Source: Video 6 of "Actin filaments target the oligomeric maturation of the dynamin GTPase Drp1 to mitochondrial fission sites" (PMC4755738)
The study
The authors use live-cell microscopy of cultured human U2OS osteosarcoma cells, together with purified-protein assays, to ask how Drp1, a central component of the mitochondrial fission machinery, assembles on mitochondria and what controls this.

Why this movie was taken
It is part of the basic description of Drp1 puncta (likely oligomers) in cells with no stated drug treatment. The cells stably express GFP-Drp1 (green), with endogenous Drp1 partly suppressed by shRNA, and transiently express mito-BFP, a mitochondrial matrix marker shown in red. Left panel: both channels. Right panel: Drp1 with the output of the particle-tracking software Trackmate; circles mark detected puncta and coloured lines are their computed tracks. The lines are overlays, not cell structures, and are already drawn in the first frame. Single confocal plane, one frame every 1.5 s, 35 frames; the printed clock (min:sec) runs from 00:00 to 00:51. Scale bar 1 µm.

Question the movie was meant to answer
How do individual mitochondrially bound Drp1 puncta behave over time, in position and in relation to the mitochondrion beneath them?

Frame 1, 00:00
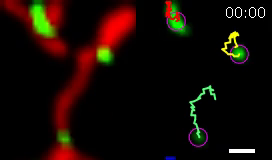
Drp1 is a dynamin-family GTPase that cycles between the cytosol and the outer mitochondrial membrane, where receptors such as Mff help recruit it. There it assembles into oligomers. From other work, a mature oligomer can encircle the tubule, and GTP hydrolysis drives constriction, with actin and ER contacts helping at many sites. Many Drp1 assemblies never lead to division, so a punctum marks bound Drp1, not a committed cut. The movie asks whether such assemblies stay put, travel along the membrane, merge or end in fission.

At the start, three Drp1 assemblies of unequal size sit on or against mitochondria. The largest is elongated along a mitochondrion and is probably either a big oligomer or several unresolved ones. A compact punctum lies to one side of the place where a thick, matrix-rich segment meets a thinner tubule, and a weaker one, probably holding less Drp1, sits at the tubule's other end, beside another matrix-rich body. The tubule's weak mito-BFP signal suggests a narrow matrix, though it could lie partly out of the plane. Matrix signal continues past the compact punctum, so no division is evident there. The drawn tracks cover the whole recording, so movement has yet to be seen.

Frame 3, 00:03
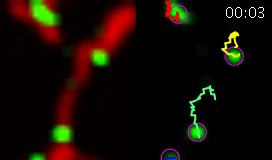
The Drp1 assemblies are already moving and changing in size within 3 s, with no division visible. At the lower end of the thin tubule, the weak punctum brightens strongly and shifts about 0.2 µm toward the tubule. It is probably recruiting Drp1 from the cytosol or from smaller membrane-bound oligomers. Drift into the focal plane could contribute, especially since another punctum appears nearby beside the matrix-rich body, but that body's mito-BFP signal does not rise comparably.

The compact punctum moves a similar distance, into the angle where the thick segment joins the tubule. Matrix signal still runs past it, so this assembly has bound without cutting. Because the mitochondrion also bends here, sliding along the membrane cannot yet be separated from being carried by it.

The elongated Drp1 assembly and the tip of its mitochondrion pull back together, so at least part of its displacement is probably mitochondrial movement. Very faint spots elsewhere are too weak to call new oligomers.

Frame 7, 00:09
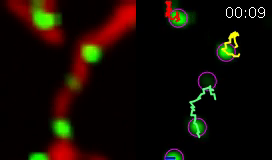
Drp1 stays assembled on the mitochondria while its puncta shift and fluctuate, and no tubule divides. The compact punctum dims sharply within one frame and recovers by 00:09, so focal drift or noise, as well as subunit exchange, can alter its signal. That weakens my earlier inference that the lower punctum's brightening showed recruitment.

The compact punctum moves inward until it overlaps the inside of the bend, as the thick segment swings toward it and the bend opens. Mitochondrial motion probably accounts for part of this approach. The lower punctum shifts about 0.2 µm up the tubule. The matrix-rich body's edge follows by less than half of that, so shared movement explains only part of the shift; the rest could be sliding or the start of local stretching.

The elongated assembly becomes rounder as its upper part fades, through compaction, Drp1 loss there or a focus change. Along the thin tubule, a faint spot I had dismissed reappears more strongly after two frames without clear signal. It may be a small Drp1 oligomer near detection threshold, but it needs to persist before I call it assembly.

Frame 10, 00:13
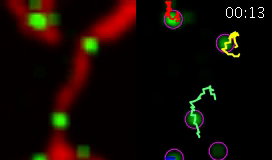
The two Drp1 assemblies on the thin tubule now move together, probably carried by the mitochondrion. Both shift the same way by similar amounts, and the distance between them hardly changes. The matrix-rich body stays nearly in place while its upper end draws out into a tapered neck behind the lower punctum. The other mitochondrion does not share this shift, so stage drift is unlikely. A cytoskeletal pull on the tubule would fit, but no motor or filament is labelled, and both puncta sliding in step is not excluded.

The compact punctum now spans the junction where the thick segment meets the tubule. Matrix signal there is hard to follow under the Drp1 signal, so constriction is possible, but neither side separates.

The faint mid-tubule spot is gone by 00:12, so it was transient or drifted out of focus. The elongated assembly's upper part returns at 00:12 and weakens again, which argues against simple compaction and favours several unresolved puncta.

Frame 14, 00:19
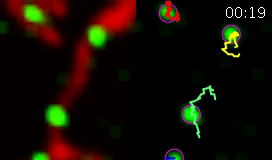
Drp1 stays bound at both ends of the thin tubule, and both assemblies now look stronger without dividing it. The lower punctum brightens by 00:15 and stays bright. The compact one dims at 00:15, then enlarges and brightens at 00:18 and 00:19. Because these changes are staggered and mito-BFP does not rise to match, net Drp1 addition is more plausible than a shared focus change, though local focus could contribute. The faint punctum beside the matrix-rich body disappears after 00:13.

The two puncta no longer move in step. The compact one moves back toward the thick segment with the junction, the lower one shifts sideways and up, and their separation grows slightly, so simple shared transport no longer explains their motion.

On the other mitochondrion, the Drp1 assembly moves away from a nearly stationary tip while its side spot blends in or fades. This favours sliding along the membrane or merging with smaller oligomers, although uneven subunit gain and loss could also shift its centre.

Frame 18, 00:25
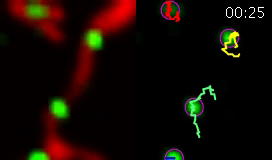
The lower Drp1 assembly is travelling up the thin tubule without cutting it. It moves farther from the matrix-rich body, which barely shifts, and closer to the compact punctum, narrowing that gap by about 14%. The tubule's bow hardly changes, and its length between the puncta shortens as much as the straight-line gap, so bending does not explain the approach. The brightest stretch of matrix stays about 0.8–1 µm from the compact punctum, while the dim stretch next to the lower assembly shortens. This favours sliding along the membrane, although contraction of that dim stretch while the neck behind lengthens could look the same. Matrix signal remains on both sides of the punctum, with a kink there but no gap. The compact assembly stays at its junction, shifting slightly toward the lower one.

At 00:24 the GFP-Drp1 signal drops at three assemblies at once, vanishing on the other mitochondrion, while mito-BFP holds steady. Most of it returns within one frame, so a brief detection or focus artefact is likelier than synchronous disassembly, even though the punctum beside the matrix-rich body, first seen by 00:03, stays bright. This makes my earlier reading of brightening as net Drp1 addition less secure.

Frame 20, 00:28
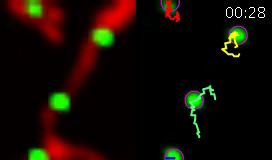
The thin tubule is straightening between its two Drp1 assemblies, probably because the mitochondrion is being pulled from the thick segment's side. The compact assembly moves outward with the junction first, mostly by 00:27, and the lower one then shifts the same way. Their separation widens briefly but ends almost as it was at 00:25. Meanwhile, the lower assembly keeps leaving the nearly still matrix-rich body, lengthening the neck behind it by about 0.3 µm. This weakens my preference for sliding at 00:25: here the membrane could simply be stretching and carrying its Drp1, although some sliding remains possible. Faint matrix signal still reaches the lower assembly from both sides, across a kink, so there is no visible division.

The lower assembly dims at 00:27 and is bright again by 00:28, a reversal too quick to read as net disassembly and regrowth. On the other mitochondrion, the visible Drp1 signal shifts farther from a nearly stationary tip, which fits sliding or uneven subunit exchange. Part of that assembly now lies beyond the field, so its more compact outline is not evidence that it condensed.

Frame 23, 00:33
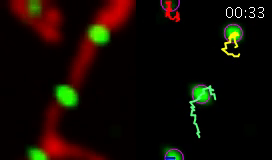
The lower Drp1 assembly is again closing on the compact one, bringing back the case for sliding that I weakened at 00:28. Their separation falls steadily by about a tenth, while the neck back to the nearly still matrix-rich body lengthens. The tubule between them stays fairly straight, so bending does not readily explain the approach. Nearly all of the approach comes from the lower assembly, which advances about 0.3 µm; the compact one moves sideways with its junction by 00:31, neither toward nor away from it. Drp1 moving along the membrane fits, but so does shortening of the dim stretch just ahead of the lower assembly while the neck stretches.

The lower assembly looks slightly elongated across the tubule, but most Drp1 spots here are drawn out along the same oblique axis whatever their tubule's direction, so I cannot read this as Drp1 spanning its width. Matrix signal continues on both sides and the kink eases, so there is no visible division.

On the other mitochondrion, Drp1 signal fades by 00:33 while mito-BFP and the other puncta stay bright. Local Drp1 loss is possible, but its earlier recovery from dimming urges caution.

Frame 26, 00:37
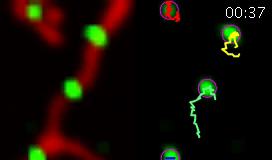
The lower Drp1 assembly continues toward the compact one. Their gap shrinks at each step, by roughly a sixth overall, while the neck to the nearly still matrix-rich body lengthens. About four-fifths of the approach comes from the lower assembly. The tubule between them bows slightly at 00:36, but its length along the curve shrinks as much as the straight gap, so bending explains very little. Since 00:19 the whole path from compact assembly to matrix-rich body has stayed near 4.6–4.8 µm while the lower Drp1 moved about 1.2 µm along it. This is what sliding predicts, although one part of the tubule shortening as the other stretches could mimic it.

The thick segment beyond the compact assembly thins and loses about a quarter of its peak mito-BFP signal, while the other mitochondrion's stays constant, so bleaching is not the cause. It may be stretching, passing matrix elsewhere or tilting out of focus.

The compact assembly elongates obliquely across its junction by 00:36, perhaps because Drp1 spans the tubule or a small oligomer has joined it. Drp1 hides the matrix there, so constriction is possible. At both assemblies matrix signal persists on each side, and no ends separate.

On the other mitochondrion, Drp1 signal returns at 00:34, so the fading at 00:33 was not lasting loss. This assembly then shifts back toward the tip, suggesting that its motion along the membrane can reverse.

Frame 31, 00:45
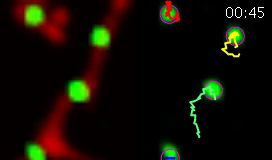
The approach of the two Drp1 assemblies stalls here: their separation stays roughly constant apart from a brief widening at 00:42, so the earlier sliding, if that is what it was, is not steady. By 00:45 both have moved sideways in the same direction as the tubule straightens, which fits carriage by the mitochondrion. The neck to the matrix-rich body also stops lengthening and becomes slightly brighter and wider, so it is no longer being visibly drawn out.

The clearest change is at the lower assembly. The matrix above it forms a blunt, slightly swollen end beside the punctum at 00:43, then reaches down along its flank by 00:45, while the neck enters from the opposite side. This offset could be a sharp kink, a tight constriction or ends just separated beneath Drp1. Without a clear gap, I would not call fission.

Beyond the compact assembly, the thick segment keeps fading, then dims sharply between 00:43 and 00:45. The other mitochondrion does not dim, so this is local: stretching, matrix redistribution or tilting out of focus. Its Drp1 remains bound.

On the other mitochondrion, Drp1 dims at 00:40 and recovers, again arguing against lasting disassembly.

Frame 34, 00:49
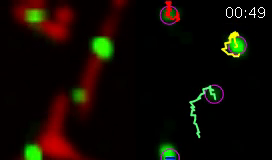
The thin tubule has probably divided at the lower Drp1 assembly. By 00:49 its GFP-Drp1 signal collapses within one frame, revealing a matrix gap: the neck from the matrix-rich body ends bluntly, while the upper tubule's end lies beside it and extends past it. Separation may have begun beneath Drp1, so the offset at 00:45 could already have been late constriction or cut ends. Mito-BFP reports only the matrix, so a thin outer-membrane link or an out-of-plane connection is not excluded.

Remaining Drp1 lies against the upper tubule's end. The loss fits rapid disassembly after GTP-driven constriction, but Drp1 on the other mitochondrion dims too, so some of it may be detection or focus, and persistence needs checking.

Both assemblies shift toward the matrix-rich body until 00:48; then the compact one, still bright, closes on the lower one. The tubule may be relaxing after release, though its motion began before the gap was visible. Matrix beyond the compact assembly remains thin and dim, without a clear second division.

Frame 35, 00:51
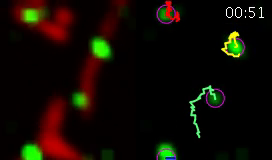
The division at the lower Drp1 assembly now looks more secure, because the matrix gap persists and widens slightly as the movie ends. The neck's tip draws back toward the matrix-rich body and becomes broader and blunter, as expected if a stretched membrane relaxes once its connection is cut. Two frames of a matrix marker still cannot exclude a thin outer-membrane link.

The remaining Drp1 stays against the upper tubule's end and moves with it, so this daughter mitochondrion appears to keep the assembly. Its signal partly recovers, as does Drp1 on the other mitochondrion, so I should not have leaned on rapid disassembly at 00:49; part of that drop was probably detection or focus, although the punctum remains weaker than before the split.

The compact assembly stays bound at its junction, with faint matrix beyond it and no clear second cut. Here, then, one mobile Drp1 assembly probably ended in fission while others persisted without visible division.

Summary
Drp1 cycles between cytosol and mitochondria, assembling into oligomers on the outer membrane that, in other work, constrict it using GTP hydrolysis. Here, Drp1 puncta stay bound while moving with, and probably along, mitochondria that bend and stretch.

By 00:13 the two assemblies on the thin tubule shift together, as expected if the mitochondrion carries them. From 00:19 to 00:37 the lower one moves about 1.2 µm away from the nearly still matrix-rich body and toward the compact one. Their straight-line separation falls from about 3.6 µm at the start to 2.3 µm at 00:37. The length of tubule between them falls equally, so bending contributes little; sliding fits best, with local stretching and shortening still possible.

The lower assembly then stalls for about 10 s. At 00:43–00:45 the matrix becomes offset beside it. A gap appears by 00:49 and persists at 00:51, so the tubule probably divided there. The remaining Drp1 stays with the upper daughter end. The compact assembly persists at its junction, while the thick segment beyond it thins and fades from about 00:31, and Drp1 on the other mitochondrion shifts back and forth, neither with a visible cut. Brief brightness swings are unreliable evidence of assembly or disassembly.

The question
Bound Drp1 puncta move within seconds, partly with their mitochondrion and probably partly along it, and their fates differ. The movie answers this partly. Persistence and mobility are clear. Shared transport is best seen up to 00:13, and stretching around 00:28. The changed spacing at 00:25, 00:33 and 00:37 supports movement along the membrane: the whole path from compact assembly to matrix-rich body stays near 4.6–4.8 µm while Drp1 changes place within it, though matrix signal is not a fixed membrane mark. On the other mitochondrion, Drp1 shifts relative to a nearly still tip, which adds support. In other U2OS work, Drp1 oligomers scan along mitochondria and stall at narrowed sites before fission (PMC13364638); travel, stall and probable division here resemble that. The frames at 00:49 and 00:51 show probable division at one mobile punctum, while other assemblies persist without visible cutting. I saw no clear merger of the main puncta. One cell region cannot show how common each fate is.

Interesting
1. Detectable Drp1 remains with only one new end at 00:51, at about a third of its earlier signal. In other work, endogenously tagged Drp1 splits roughly equally between the two tips (PMC13364638). Here the oligomer may have split unevenly, or a weak remainder on the neck may fall below detection. GFP-tagged Drp1 can also resist disassembly (PMC7479153), so persistence may be partly due to the tag. Faster volumetric imaging with an outer-membrane marker, over many divisions, would test for a bias and show whether the membrane is fully cut.

2. The matrix-rich body's neck lengthens until about 00:37, but then stops and becomes slightly wider and brighter some 10 s before the gap. Its tip retracts after the gap appears, which fits release of some tension, yet the neck was no longer being drawn out just before the cut. Confidence is moderate for relaxation, low for a causal role of tension. Laser cutting similar tubules, or perturbing microtubules and actin separately, would test this.

3. The assembly that travelled farthest, about 1.6 µm net, marks the probable cut, while the compact one, of similar brightness before the split as far as the saturated signal shows, does not divide its site. Amount of Drp1 alone may not determine fission; local ER, actin or membrane shape could. This is one example, so confidence is low. Imaging ER and actin alongside Drp1, with calibrated intensities and photobleached or photoactivated outer-membrane marks, would test this and separate sliding from carriage.

